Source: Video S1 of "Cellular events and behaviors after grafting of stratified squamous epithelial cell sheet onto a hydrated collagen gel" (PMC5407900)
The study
The authors grow normal human epidermal keratinocytes (NHEK, neonatal) into a stratified, roughly circular cell sheet on a temperature-responsive insert, release it by cooling to 20 °C without enzymes, and place it on a type I collagen gel as an in vitro model of grafting onto a wound bed. They then follow what the cells in the sheet do.

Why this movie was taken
It is part of the basic time-lapse description of the grafted sheet, covering the first 2 days after grafting and focusing on the sheet periphery. The gel is plain collagen, without embedded fibroblasts. Imaging is phase contrast at a single position, with no fluorescent marker or stain; colour tints do not report any molecule. There is one panel: the textured area on the left is the cell sheet, and the smoother area on the right is the collagen gel beyond its edge. No clock or scale bar is visible in the frames supplied, and the frame interval is not stated.

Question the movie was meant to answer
What do the edge of the sheet and the cells near it do, if anything, during the first 2 days on the gel?

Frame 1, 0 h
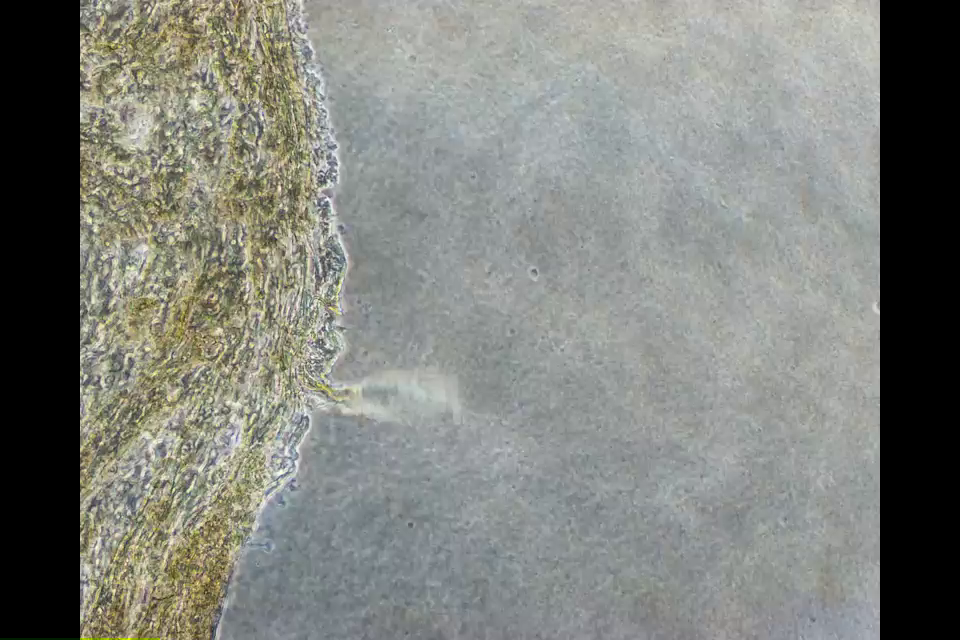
The sheet is a small piece of cultured epidermis. In stratified keratinocyte cultures generally, basal cells hold the matrix through integrins and divide, while the layers above differentiate, flatten and are bound together by desmosomes. Cooling releases the sheet without enzymes, so its junctions and some of the matrix deposited beneath it should remain, but the basal cells must now re-engage a new substrate, type I collagen, typically through α2β1 integrin. The edge is also newly free: in skin wounds, such a margin prompts keratinocytes to loosen their junctions, extend lamellipodia and crawl out, with cells behind following. The movie asks whether the grafted edge does this, stays put or retracts.

At the start, the sheet is intact and apparently not yet migrating. It is thick and optically dense, as expected of several overlapping cell layers, and individual basal cells cannot be resolved. Deeper in, many profiles look rounded, whereas near the margin they are elongated and run along the edge, perhaps reflecting tension or recoil and folding after release. A narrow fringe of small, rounded cells and one projecting tag of tissue line the boundary. I see no broad lamellipodia, and the gel beyond carries no evident spread cells, so any later outgrowth can be traced to the sheet.

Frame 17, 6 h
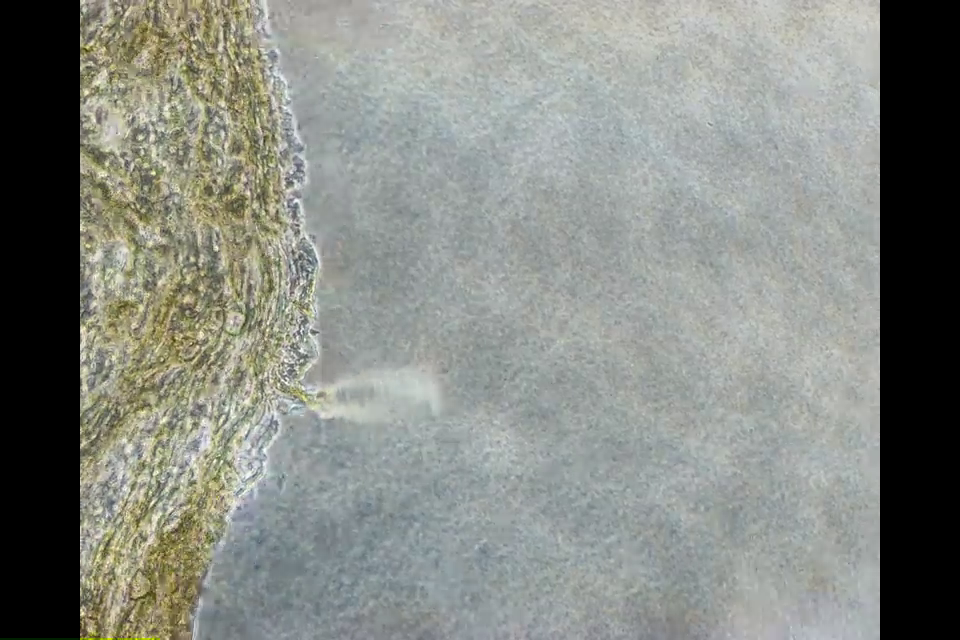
The sheet has not begun to grow out over its first 6 h on collagen: its margin draws back toward the sheet interior by about 4% of the field width, with no lamellipodia or cells crossing onto the gel. The texture of the gel also shifts toward the sheet, but only about a quarter to a third as far, so drift or gel settling explains a minority of the retreat and the tissue itself is moving over the collagen. The edge, its rounded fringe and the projecting tag travel together, farthest along the uppermost margin, as expected if junctions survived release. In other work, keratinocyte sheets lifted off their substrate shrink, and blebbistatin reduces this (PMC3599259), so actomyosin tension against weak collagen adhesion is a likely cause here.

Within the sheet, a rounded, clear profile becomes more distinct among the elongated cells near the margin; it may be a swelling cell or a small fluid pocket. It moves inward slightly less than the edge does, so the strip between them is already shortening a little. The quiet edge probably reflects cells still re-engaging the substrate and has yet to show a wound-type migratory response.

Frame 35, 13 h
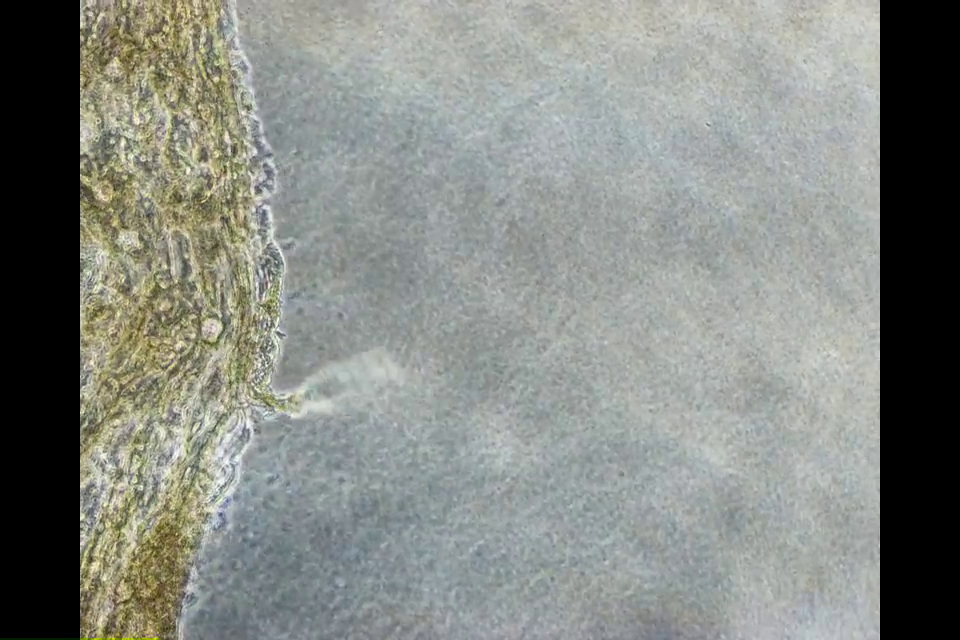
The sheet is still retracting rather than growing out, and part of this now looks like contraction of the tissue itself. The margin draws back steadily, and beside the rounded, clear profile it moves farther than the profile does, so the strip of elongated cells between them narrows. Stage drift alone would not compress tissue this way, which weakens that explanation for the whole shift, although drift may still contribute. The cells are probably pulling on one another by actomyosin tension through intact junctions, with too little grip on the collagen to resist. The fringe is drawn into a tighter, smoother border, again with no clear lamellipodia.

The projecting tag stays anchored, but its filmy end bends and then swings to a new angle, so it is probably loose material in the medium rather than cells crawling over the gel. The clear profile persists and enlarges slightly, favouring a lasting swelling cell or fluid pocket; its identity remains unresolved.

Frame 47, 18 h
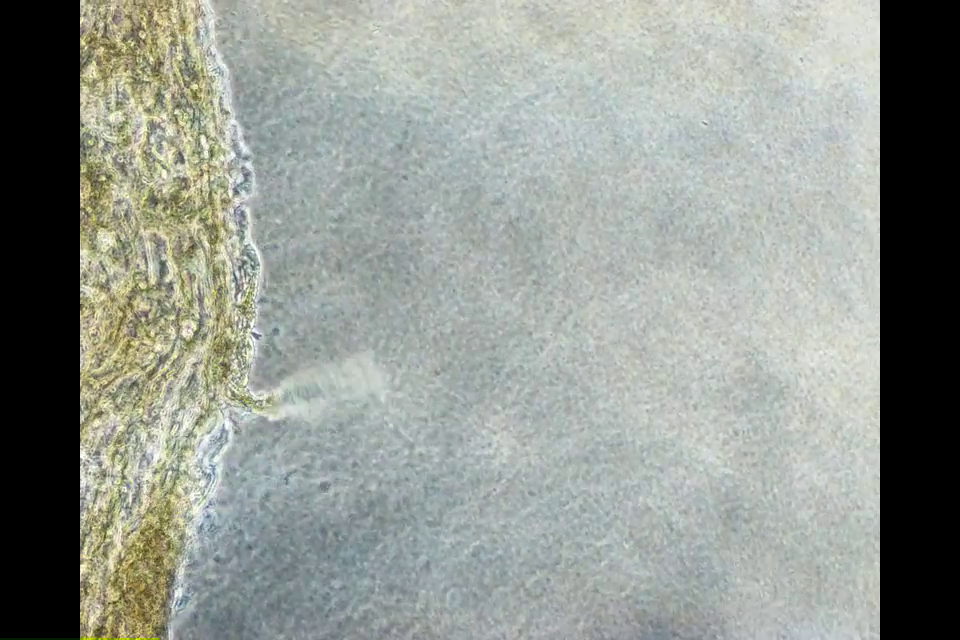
The sheet is still being pulled inward as a joined tissue, at a nearly constant pace through 18 h, with no lamellipodia spreading onto the collagen. The margin, the tag's base and the clear profile retreat almost equally, so the strip of elongated cells between profile and edge barely narrows further. The local compression seen earlier has therefore mostly paused. The lower margin retreats about half as far as the upper, and the gel beyond shifts only about a sixth as far as the margin near the tag, which argues against simple stage drift. Tension or recoil elsewhere in the sheet is probably dragging this edge over a substrate its basal cells grip only weakly, while desmosomes and other junctions keep the cells together.

Below the tag, a few rounded, cell-sized profiles now lie just outside the dense layers. They may be fringe cells uncovered as the thick tissue withdraws, or the first basal cells to emerge beneath it.

The clear profile shrinks late in the interval, reversing its earlier swelling. It may be a fluid pocket draining or a cell losing volume, though a focus change could contribute. The tag's filmy end swings away and back, supporting loose material rather than crawling cells.

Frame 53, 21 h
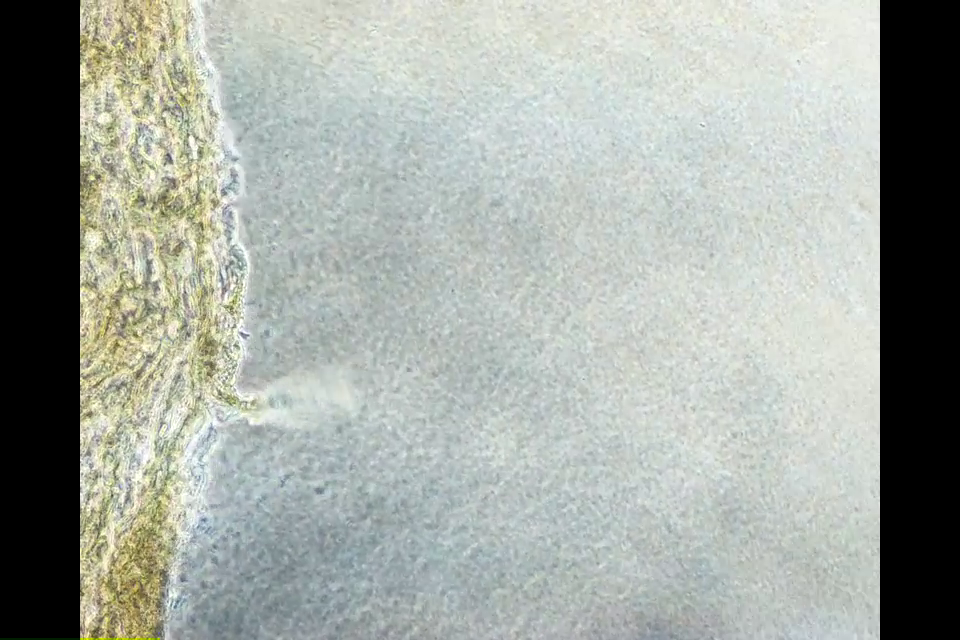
The sheet keeps sliding inward as one joined tissue, gradually through the interval, and still sends no lamellipodia out onto the collagen. The margin, a small dark particle stuck to it, the tag's base and landmarks deeper in the sheet retreat by similar amounts, while the lower margin again lags and the gel farther out hardly moves. Tension or recoil is therefore probably still outpacing the basal cells' grip on collagen along most of the edge, while intact junctions transmit the pull.

Below the tag, where retreat is slowest, a pale border holding several small, rounded profiles now separates the dense layers from the gel. These could be thin edge cells coming out from beneath the sheet, or cells left uncovered as the thick layers withdraw; the dense layers lagging here would also fit better adhesion.

Near the tag, the elongated profiles look straighter and converge on its base, perhaps because tension aligns cells around the notch there. The clear profile is small and hard to distinguish, which fits further draining or volume loss, but the softer, brighter image could also hide it.

A faint smooth rim borders part of the upper margin at 21 h. It could be an early flattened cell edge, but a focus change could equally produce it.

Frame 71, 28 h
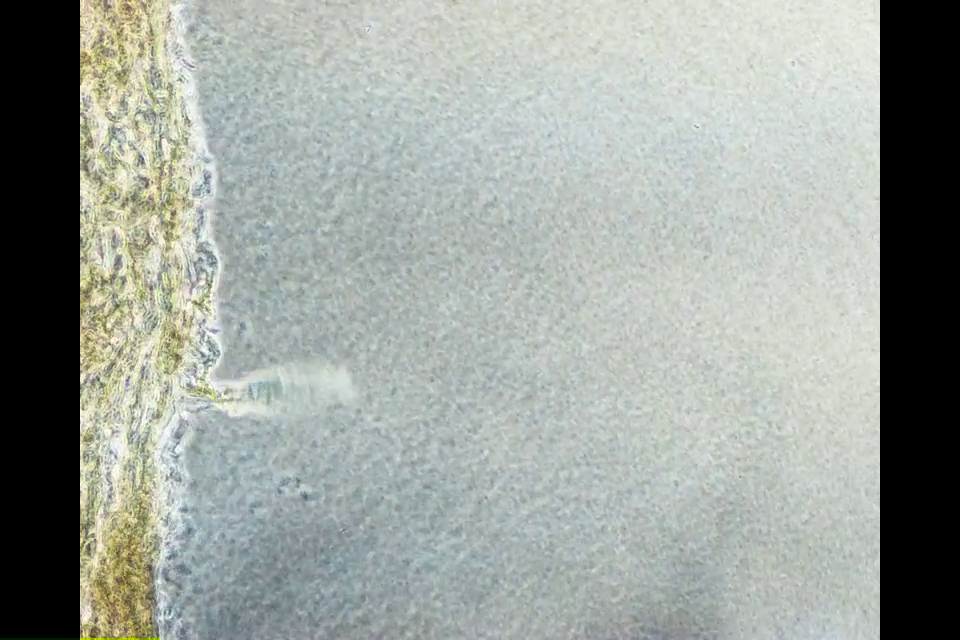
The sheet keeps drawing inward as a joined tissue through 28 h, but its pace near and above the tag falls by roughly 40%. The margin and landmarks inside the sheet there retreat by similar amounts, so intact junctions are probably still passing tension through the cells. Near the tag, elongated profiles that fanned toward its base now run more nearly parallel to the edge, perhaps because this uneven pull turns and straightens the tissue.

The lowest margin behaves differently: it now moves little more than the gel beside it, as if the cells there have gained a hold. Along it a pale band of small, dark, cell-sized profiles has filled in outside the dense layers, two or three profiles wide. This is probably a fringe of thin keratinocytes at or just beneath the edge, the first hint of spreading, although cells left behind by the withdrawing layers would look similar.

Elsewhere the gel just beyond the edge shifts only about a quarter as far as the sheet, no more than the gel far out, so the tissue seems to slide over collagen rather than drag it. One round mark near the tag does follow the margin and may be attached to it. The faint rim on the upper margin has not broadened, and the tag's filmy end still swings freely.

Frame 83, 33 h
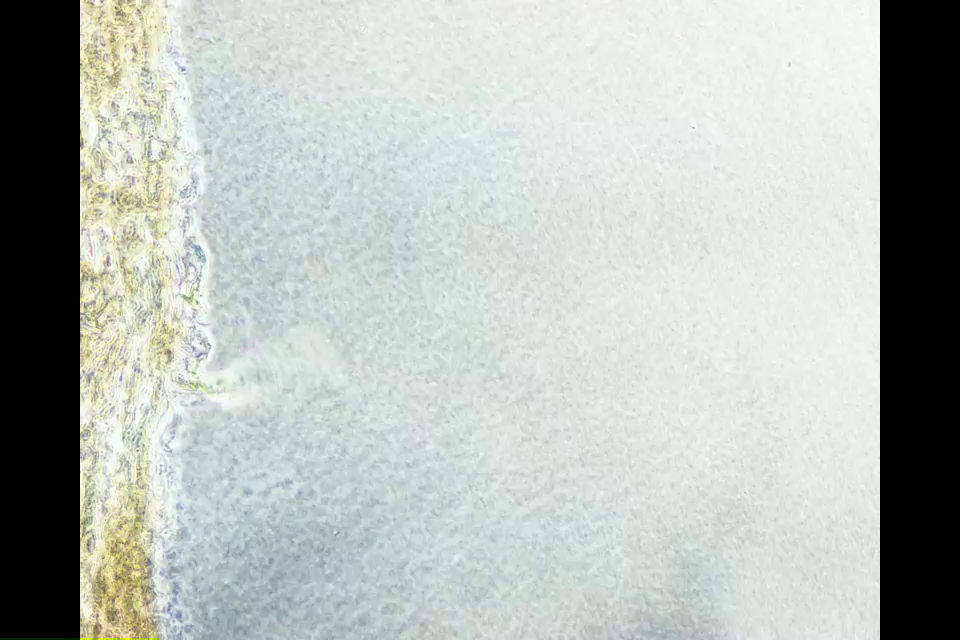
The sheet remains a joined tissue whose inward creep is dying away by 33 h. The rounded cells and looped folds along the fringe keep their shape and order, so edge cells there are not visibly changing neighbours or leaving the group. Intact desmosomes and other junctions probably hold them together.

The active pull is less certain now: the gel also shifts toward the sheet, by roughly 30–50% as much as the margin near and above the tag. Drift or bulk gel movement may therefore account for much of this interval's retreat, leaving a modest contribution from tissue tension. The lower margin scarcely moves in the field, so relative to the gel it has stopped retreating and begun to edge very slightly outward. The pale band of small, dark profiles still lines it, which fits edge cells gaining a hold on collagen there, though it has not become wider.

The thin rim above the tag has not become a lamellipodial front, although the brighter image at 33 h could hide a very flat one. The tag's filmy end swings down into focus by 32 h, then back up, while its base stays attached, consistent with a loose flap.

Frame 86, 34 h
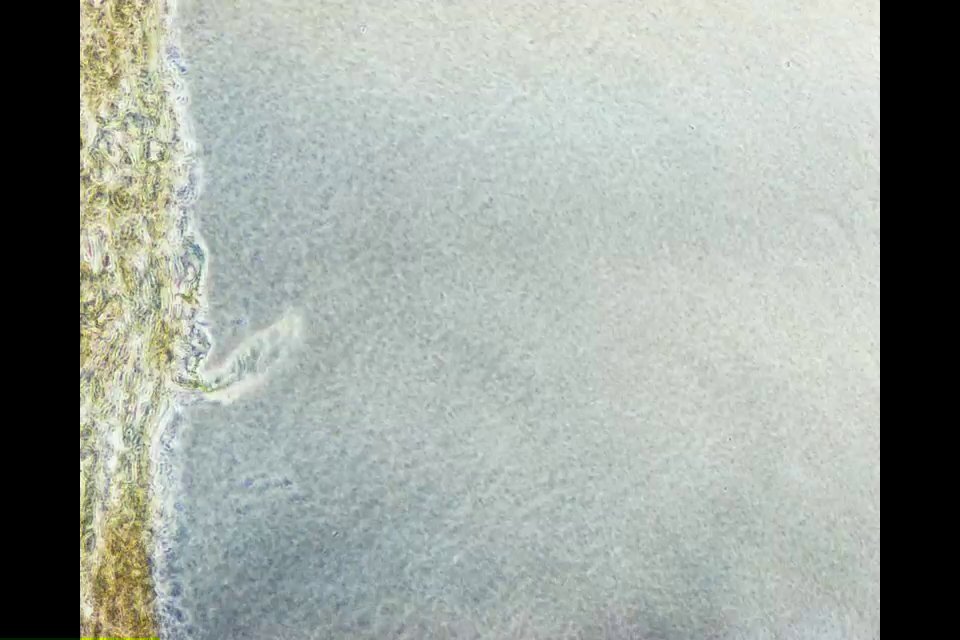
The sheet hardly changes over this hour: its margin, the looped folds of the fringe and the tag's base almost hold their positions, and the small remaining creep near and above the tag matches that of the gel. Tissue and gel moving together means the edge has stopped retreating over the collagen, but one hour is too short to show that tension has relaxed or that basal cells have gripped it.

The image is darker and crisper than at 33 h, and shows no broad lamellipodia and no single cells out on the gel. It does confirm the pale band of dark, cell-sized profiles outside the dense layers below the tag, so that band is not a product of the earlier brightness. A small cluster of similar profiles also bulges from the upper margin. These cells stay in contact with the sheet, so any outgrowth so far is short and joined, probably because junctions still hold the edge cells to their neighbours.

Only the tag's filmy end clearly moves, swinging up and coming into focus as a narrow, folded flap about its fixed base, consistent with loose tissue stirred by the medium.

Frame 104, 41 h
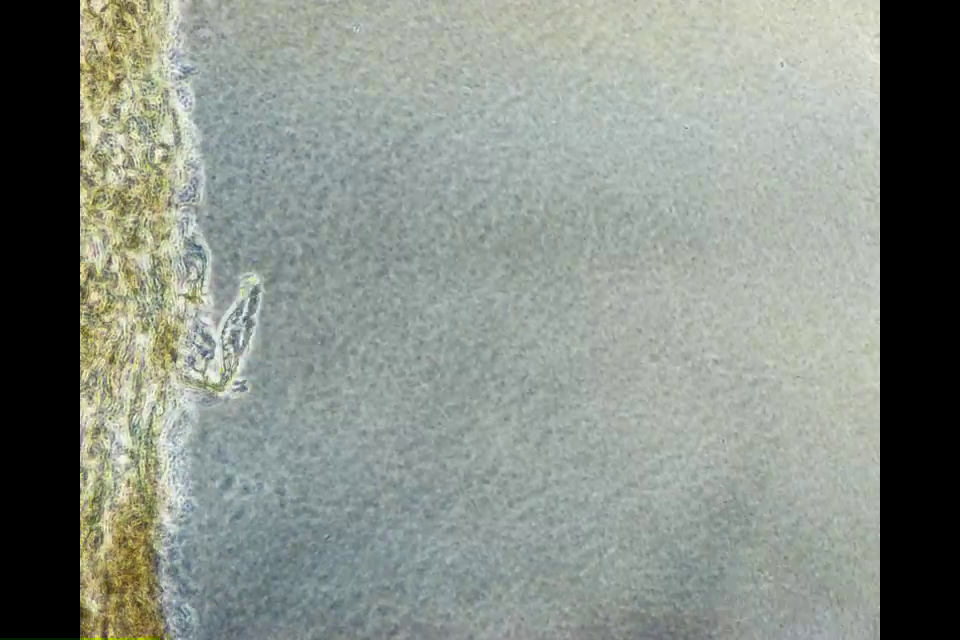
The sheet's retreat has ended and its edge begins to ease outward. The lower margin creeps toward the gel throughout these hours, and the margin near the tag and above joins it gradually from about 36–37 h, rather than in one final jump. The gel meanwhile continues its slow shift toward the sheet at an even pace, so one shared drift cannot explain both movements: relative to the collagen, the edge gains about 1–2% of the field width, most below the tag. Inward tension has probably fallen or is now outweighed by adhesion and spreading of cells at the edge, though passive flattening of the tissue would look similar.

The fringe's looped folds and rounded cells keep their order, so the tissue moves as a unit. The pale band of dark, cell-sized profiles below the tag advances with the dense layers without widening, and the dark cluster on the upper margin now ends in a pointed projection toward the gel. This suggests short protrusive outgrowth by cells still joined to the sheet, with no broad lamellipodial front.

The tag's filmy end swings level, lifts out of focus for several hours, then drops sharply into focus folded back beside the edge. Its base never releases, confirming a hinged flap moved passively.

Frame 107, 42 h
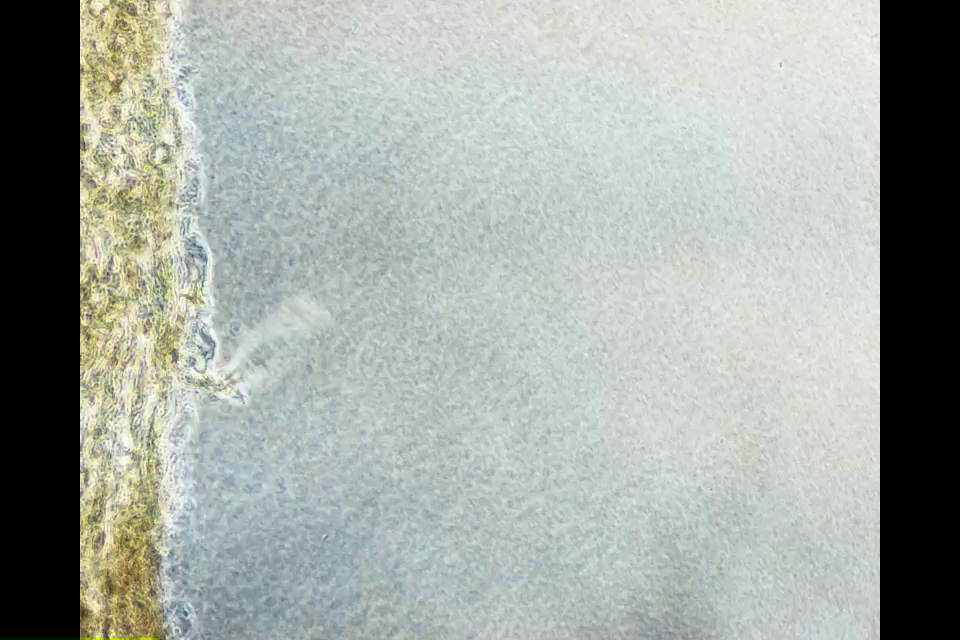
The sheet's edge shows almost no change over this hour: it neither retreats nor makes a visible advance. The looped folds and fringe cells keep their places and order, and the lower margin edges outward by a barely measurable amount while the gel shifts as slightly the other way, the same slow trend as in the preceding hours. Cell grip on the collagen now at least matches any remaining inward tension, but so small a shift cannot show how strongly the cells adhere. The pale band of dark, cell-sized profiles below the tag and the small projecting cluster on the upper margin persist, still joined to the sheet and without broad lamellipodia.

The tag's filmy end swings away from the edge and lifts out of focus, and its small prong tilts slightly, while the base remains attached. This again fits a loose flap stirred by the medium. Its departure uncovers a small, round object just off the margin. The same object was already visible there before the flap folded down at 41 h, so it is a lasting particle or mark and not a cell that has newly migrated out.

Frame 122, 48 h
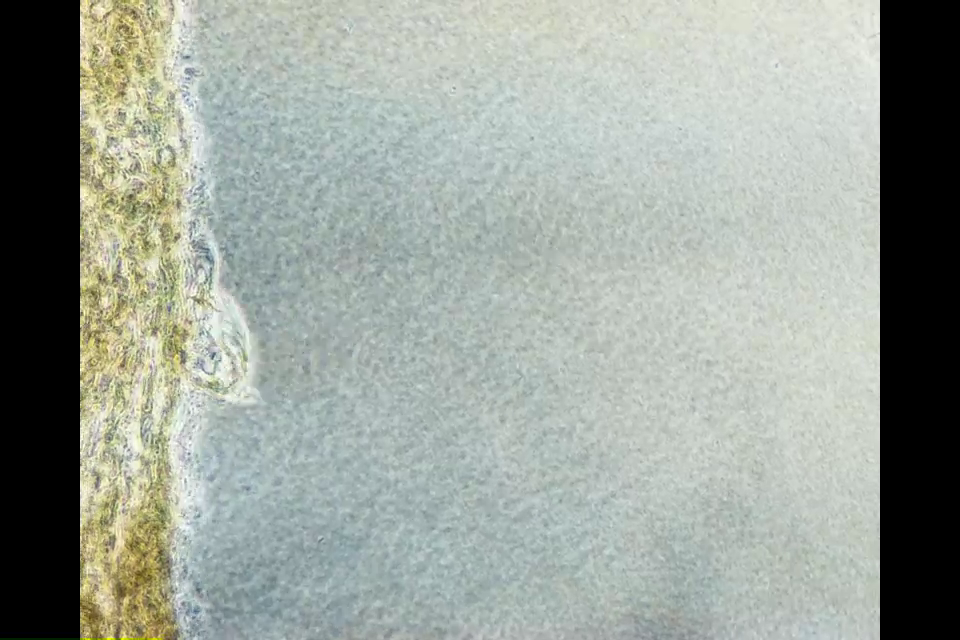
The sheet edge eases farther outward between 42 and 48 h, faster than before, and it does so as joined tissue. The looped folds, fringe cells and the dense tissue behind the lower margin are carried toward the gel in unchanged order, by about 1.3% of the field width below the tag and roughly half to two-thirds of that above it. Gel texture shifts slightly the opposite way, toward the sheet, so shared drift cannot explain the advance. The tissue may be relaxing or flattening after its contraction, or be carried by basal cells now moving out on collagen; phase contrast cannot show which.

The pale band of dark, cell-sized profiles outside the dense lower tissue goes forward with it, so the true cell edge advances too, though the band stays only two or three profiles wide. On the upper margin a small cluster still projects toward the gel. Over 2 days on plain collagen this edge therefore changes from retreat to a slow, cohesive advance with a thin fringe, but no lamellipodial front or stream of separated cells appears.

The apparent new bulge at 48 h is the loose flap, which waved out of focus through 47 h, folded back over the margin. It hides the small round object again.

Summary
The grafted sheet is stratified keratinocyte tissue, held together in general by desmosomes and other junctions, whose basal cells must re-engage collagen after release. From 0 to 28 h its margin drew inward, by about 15% of the field width near and above the tag but only about half as far below it, so the slanted edge straightened. Fringe cells and folds mostly kept their order, so the tissue moved largely as a unit. Local narrowing by 13 h suggests contraction, probably through actomyosin tension or elastic recoil. Shared drift explains only part, because the gel moved about a fifth as far as the edge near the tag.

Retreat slowed after about 21 h. Below the tag the edge moved little more than the gel by 28 h; elsewhere retreat ended around 34 h. The whole edge then eased outward to 48 h, fastest at the end and most below the tag, while the gel kept shifting the other way. Rounded profiles appeared outside the dense lower layers from about 13–21 h and formed a continuous pale band by 28 h, which later advanced with the edge. The tag's loose flap swung passively throughout.

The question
The movie answers this largely. The edge first retreats as joined tissue (0–28 h), comes to rest (about 34 h) and then slowly advances (34–48 h), gaining roughly 4% of the field width relative to the gel below the tag. No broad lamellipodial front or stream of separated cells appears, so extensive wound-type outgrowth did not occur at this site.

A thin fringe of cell-sized profiles at the edge, mainly below the tag, makes modest early spreading likely. Cells left outside retracting dense layers could look similar. One position without markers cannot show cell division, adhesion, differentiation or the behaviour of basal cells beneath the sheet.

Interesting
1. The pale band could be basal cells emerging from beneath the sheet, or a thinned border left by contraction. In the same study's movie from 2 days onward (Video S2), a broad layer of small cells lies beyond a dense ridge, which favours emerging cells. In mouse scratch wounds basal cells move while suprabasal cells stay put (PMC7723264). I am confident of the band, moderately of its origin. Sparse nuclear labelling, confocal side views and basal keratin staining would test it.

2. Retreat stops first where the band forms. Local adhesion may resist tension, which elsewhere turns elongated profiles parallel to the edge. In lifted keratinocyte sheets, blebbistatin reduces shrinkage (PMC3599259). I am confident of the timing, less so of the cause. Traction maps, laser cuts and blebbistatin would test it.

3. The gel shifts toward the sheet all through the movie, nearly uniformly, with only slightly more movement near the edge. Settling or stage drift probably dominates, and any keratinocyte pull on collagen is weak; my confidence is low. Embedded beads, fixed stage markers, a cell-free gel and α2β1 integrin blockade would separate these.

